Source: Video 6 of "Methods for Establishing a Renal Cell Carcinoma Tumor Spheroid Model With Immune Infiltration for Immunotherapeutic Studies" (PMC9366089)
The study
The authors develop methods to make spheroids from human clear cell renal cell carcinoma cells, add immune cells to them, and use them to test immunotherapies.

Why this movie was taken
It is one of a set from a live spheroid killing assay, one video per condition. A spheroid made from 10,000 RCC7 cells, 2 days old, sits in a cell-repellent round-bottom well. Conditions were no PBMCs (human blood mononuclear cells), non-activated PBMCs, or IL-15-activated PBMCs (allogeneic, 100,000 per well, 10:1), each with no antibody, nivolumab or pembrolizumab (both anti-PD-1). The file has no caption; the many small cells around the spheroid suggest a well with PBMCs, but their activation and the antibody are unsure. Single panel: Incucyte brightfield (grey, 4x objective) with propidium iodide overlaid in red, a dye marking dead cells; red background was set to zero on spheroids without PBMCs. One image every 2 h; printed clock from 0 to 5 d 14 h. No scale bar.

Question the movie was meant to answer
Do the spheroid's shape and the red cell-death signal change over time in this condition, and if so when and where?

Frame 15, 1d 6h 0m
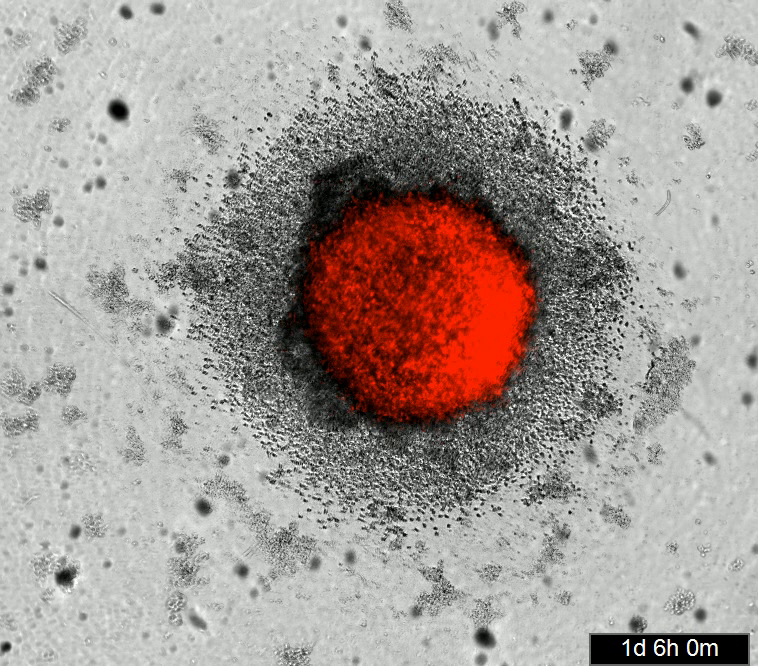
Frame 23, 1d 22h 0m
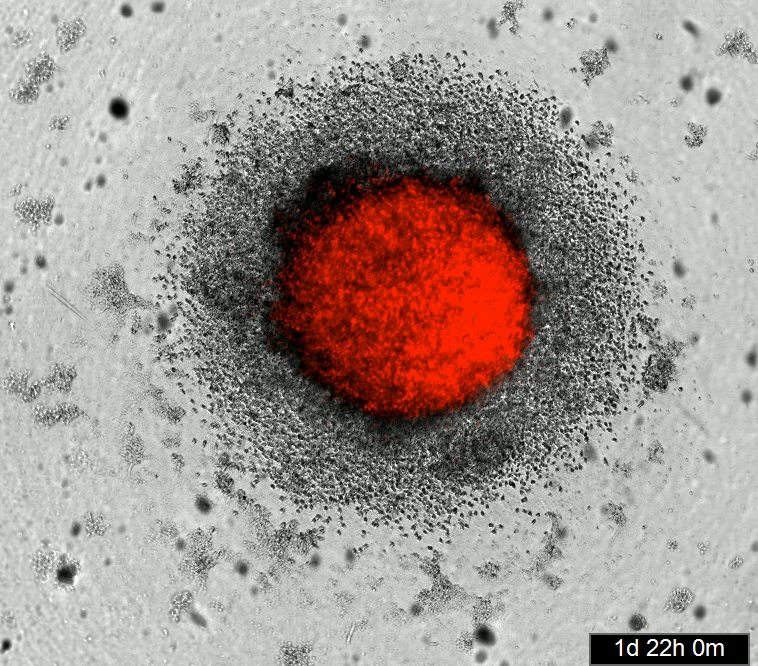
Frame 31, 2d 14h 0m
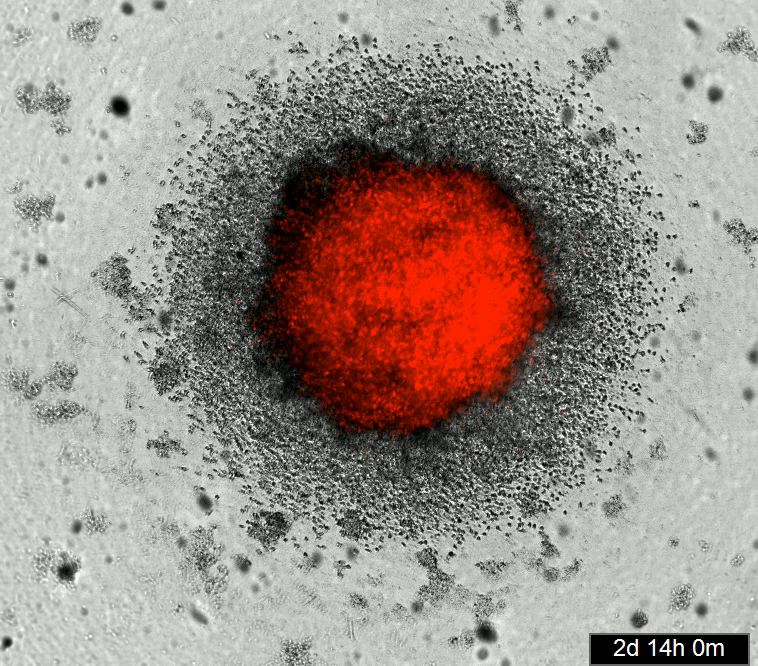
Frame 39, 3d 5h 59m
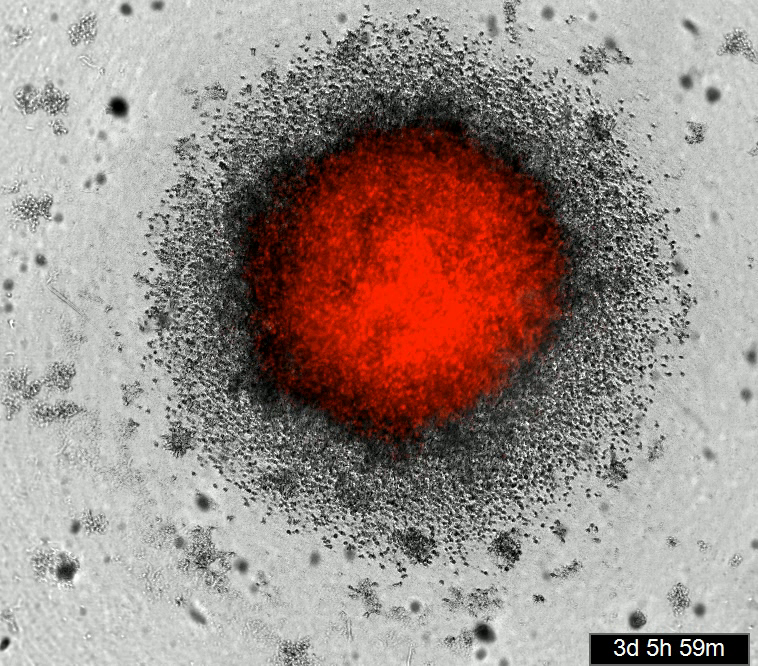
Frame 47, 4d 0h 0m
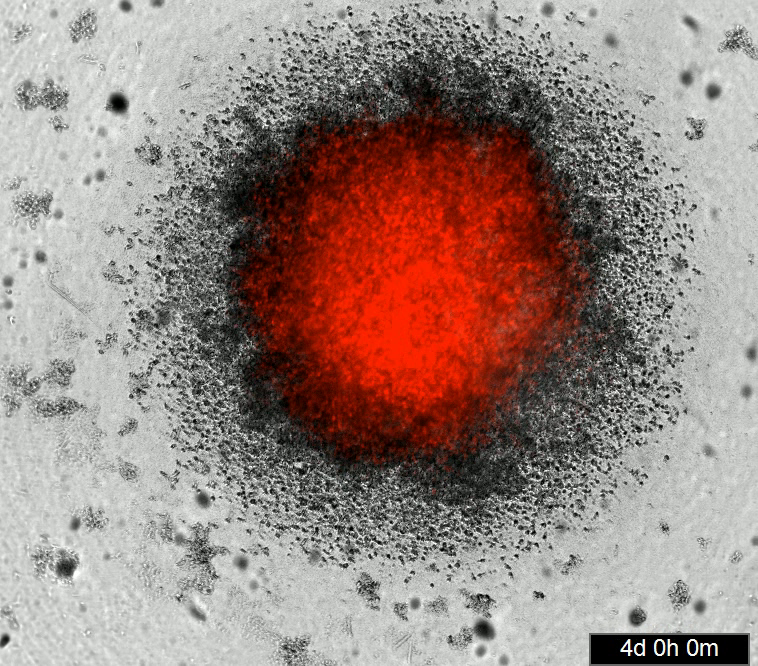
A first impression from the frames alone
Membrane-compromised spheroid keeps expanding for four days without fragmenting. Seen: the labelled outline widens in nearly every interval from about 1 d 6 h to the end (about 2.4-fold in area by the earlier notes). The mass becomes ragged but stays one body. Known: passive dead spheroids often shrink, shed cells or crumble, and the no-PBMC siblings in the notes stay similar or contract. Inference: steady spreading over days suggests a continuing process. This could be PBMC infiltration wedging tissue apart, slow protease digestion of junctions and matrix, outward pulling by attached lymphocytes, or late death of a hidden living rim. If so, expansion of projected size after killing would be misread as tumour growth in a size-only assay.

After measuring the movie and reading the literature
Tumour ball keeps widening while immune cells attack
In three of three filmed wells where immune cells attack a kidney-cancer cell ball, the dye-marked outline more than doubles in area over four days while the main mass stays connected, against none of three wells without immune cells; the film cannot say how much of the wider mass is tumour and how much is immune cells, and larger size of attacked spheroids is already in print.

What cannot be tested comes first. Tumour and immune cells share no separate label, the film is one plane, no killed spheroid without PBMCs exists, and the probable non-activated wells could not be opened. Mechanism is therefore inference.

The observation holds. In Video 6 the spheroid's visible face is dye-positive by about 12 h. The labelled outline then grows 2.47-fold, from 41,182 to 101,889 px, between 1 d 6 h and 5 d 14 h, rising in 42 of 50 steps and slowing after about 4 d 6 h. It survives four thresholds at 1.9 to 2.6-fold. The opaque body, drawn from non-red pixels alone, grows 2.24-fold, so late staining of a hidden rim is not the whole cause. The main mass stays connected but roughens, and specks outside it rise from 21 to 122, about 1.4% of its area.

It goes with immune cells: 3 of 3 PBMC wells widen and 0 of 3 wells without PBMCs do. This does not separate activation from mere PBMC presence.

The added area is a dim ragged rim. Displayed red beyond the first radius ends at 44 to 53% of the total in the three wells, and dark clumps sit on the rim. Patch matching recovers an imposed 2% dilation in 5 of 5 real frame pairs, yet finds whole-body outward motion in only 1 of 3 wells (Video 9). Video 6 nets about zero and late on even gives negative values, against any single shared swelling; rotation and clipping may disturb the test. The best reading, about 75%, is loosening and spreading of dying tissue plus PBMCs gathering on and in it, in shares that cannot be fixed. The paper's 26% CD45+ cells at 24 h fit this. Protease digestion and pulling are untested. PI can also enter living cells over time, by the authors' own protocol.

The authors saw the process: activated wells 'started disaggregating after 24h', and Figure 6A shows a larger mass at 68 h. Figure 6B plots mean red intensity, not area.

The nearest paper opened, PMC8744335, reports CAR T-attacked spheroids larger than controls at 24 h, blames swelling and attached T cells, and warns that size contradicts the viability stain. Another system shrinks (PMC6417026). What is left is a four-day course in three renal wells: a new case of a known kind, useful mainly as a caution for size-only assays.

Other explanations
1) Constant true size with late staining of a hidden rim: about 5%; needs a constant opaque body, which grows 2.2- to 2.5-fold in 3 of 3 wells, also from non-red pixels alone. It could still add to the red outline.
2) Mainly PBMC accretion or proliferation: about 40% as larger part; supported by main and Video_3 texture, contradicted by Video_9. Needs cell labels.
3) Mainly spreading, flattening or swelling of tumour material: about 30% as larger part; supported by Video_9, not by main and Video_3. Needs volume.
4) Tumour growth: about 3%; no-PBMC spheroids do not grow (0 of 3) and the visible face is PI-positive. But the protocol warns that PI enters cells over time 'even when not dead', so full death is not proven.
5) Protease digestion or pulling by lymphocytes: untested; pixels cannot tell.
6) Imaging artefact (threshold, focus, plate move): under 5%.
7) Passive relaxation of any dead spheroid: untested; no such control exists here.
8) Any PBMC contact rather than activation: untested; Videos 2, 5, 8 not opened.

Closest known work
Nearest, opened: PMC8744335. HER2-CAR T cells on BT474 spheroids: at 24 h attacked spheroids are significantly larger than untreated or mock-treated ones, put down to swelling (citing Szoor et al. 2020, not found) and to bound CAR T cells; the authors say this size rise contradicts the viability stain and hampers size readout. Same: enlargement under attack, both main explanations, the warning. Different: CAR T, 24 h, live core, no multi-day curve. Left as new: the 4-day time course in 3 renal wells and the between-well difference in internal motion.
PMC6417026 (opened, passages): T/NK cells on HT29 give smaller spheroids at 48 h, the opposite sign.
PMC4422268 (opened, passages): NK cells accumulate and proliferate at the periphery during destruction; no size increase in passages read.
PMC5951939 (opened, passages): size methods with V-delta-2 T cells; no enlargement in passages read.
PMC8197009: RCC immune spheroids, search result only.

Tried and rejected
Hidden rim with constant size: rejected by the opaque body, then rechecked with non-red pixels only because the overlay does alter green (about 33 in strong red). Threshold artefact: growth survives four cut-offs. Plate move at frame 55: area barely changes. Uniform internal dilation as a shared mechanism: not found in 2 of 3 wells, found in 1 of 3; the first control was trivial (same frame warped) and was redone on real frame pairs. A strict 'no shedding' claim: rejected, specks rise in the main movie. Non-activated control: could not be opened. Nine searches.

